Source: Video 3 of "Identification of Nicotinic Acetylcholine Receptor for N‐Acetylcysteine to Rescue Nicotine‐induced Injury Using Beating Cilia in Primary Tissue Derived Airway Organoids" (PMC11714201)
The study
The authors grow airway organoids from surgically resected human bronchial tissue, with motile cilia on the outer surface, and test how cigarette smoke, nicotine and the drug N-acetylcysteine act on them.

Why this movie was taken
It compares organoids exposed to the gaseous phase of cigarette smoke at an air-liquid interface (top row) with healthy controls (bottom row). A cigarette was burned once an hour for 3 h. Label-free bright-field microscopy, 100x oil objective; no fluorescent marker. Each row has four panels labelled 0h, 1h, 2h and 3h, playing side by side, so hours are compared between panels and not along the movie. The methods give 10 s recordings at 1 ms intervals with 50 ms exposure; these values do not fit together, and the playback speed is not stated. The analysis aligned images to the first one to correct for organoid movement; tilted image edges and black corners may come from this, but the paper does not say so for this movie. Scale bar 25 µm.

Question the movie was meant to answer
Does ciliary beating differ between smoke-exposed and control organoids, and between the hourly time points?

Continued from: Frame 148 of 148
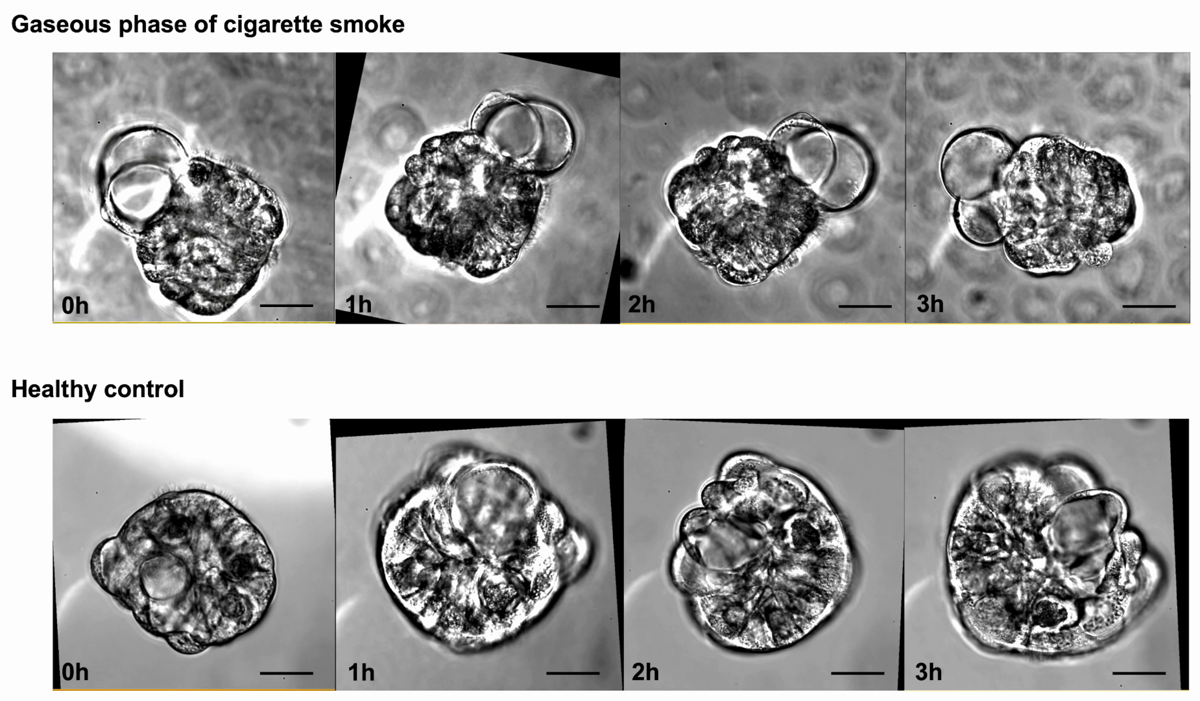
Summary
Each organoid is a small epithelial ball with multiciliated cells facing the medium. In airway epithelium generally, dynein-driven bending of these cilia moves fluid; on a free organoid, uneven thrust can turn the whole ball.

Cilia beat at 0h, 1h and 2h of the smoke series and on all four controls: the fringes and ciliated patches change from image to image far more than the cells beneath. At 3h of smoke a short tuft of cilia still stands on the cell mass but is frozen throughout, changing no more than the cell bodies.

The 0h smoke-series organoid, recorded before exposure, turned slowly anticlockwise, by about nine degrees near frame 100, thirteen by frame 137 and fourteen at the end. If border tilt records movement correction, the 1h organoid turned about twelve degrees the same way. The controls turned about two to three and a half degrees, and the 2h and 3h smoke-exposed organoids did not turn.

The 0h jumps at frames 100, 129–137 and 146 were probably correction lapses. No organoid visibly deformed or shed cells within its recording, though the 0h one probably rolled slightly out of plane or drifted in focus.

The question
Yes, for this pair of series. The visible cilia beat before exposure and after one and two hours of smoke gas but are motionless after three, while the 3h control still beats. The tuft is sharp enough for bending to have been seen.

A slowing at 2h is likely but less certain. The 2h flank repeats its pattern about every eleven movie frames and the opposite tuft about every seven, whereas 0h, 1h and the controls show no such slow, traceable cycle. Non-COPD bronchial cells in one study beat at about 11 Hz [PMC8469815]; with 50 ms per image, that would give fewer than two images per stroke, so a fast beat could be undersampled or look falsely slow. Frequency in hertz and stroke amplitude remain unmeasured.

Only one organoid is shown per condition and hour, and only part of its surface is in view, so the movie cannot say whether every cilium stopped at 3h or how often this happens.

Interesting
1. Beating and turning come apart. The 2h smoke-exposed organoid beats along its flank yet does not turn, and the 0h control beats but turns only about three degrees. The observation is firm; balanced thrust or contact with a surface are guesses. Tracer beads, tracking of many organoids and a dynein inhibitor would separate thrust from drift.

2. At 3h the cilia stand but do not beat, so the visible tuft was stopped rather than shed. Oxidised or aldehyde-modified axonemes, low ATP or altered calcium signalling could each do this. The arrest is clear; its cause and reversibility are not. Washing out the smoke, live/dead staining and ATP imaging would test whether the cells are alive and can recover.

3. The paired clear protrusions exist before exposure and recur at every hour of the smoke series. They may be fluid-filled blisters or swollen cells, perhaps reflecting local ion and water transport. Their persistence is clear; their identity is a guess. Membrane and nuclear dyes, with CFTR activation or block, would test it.

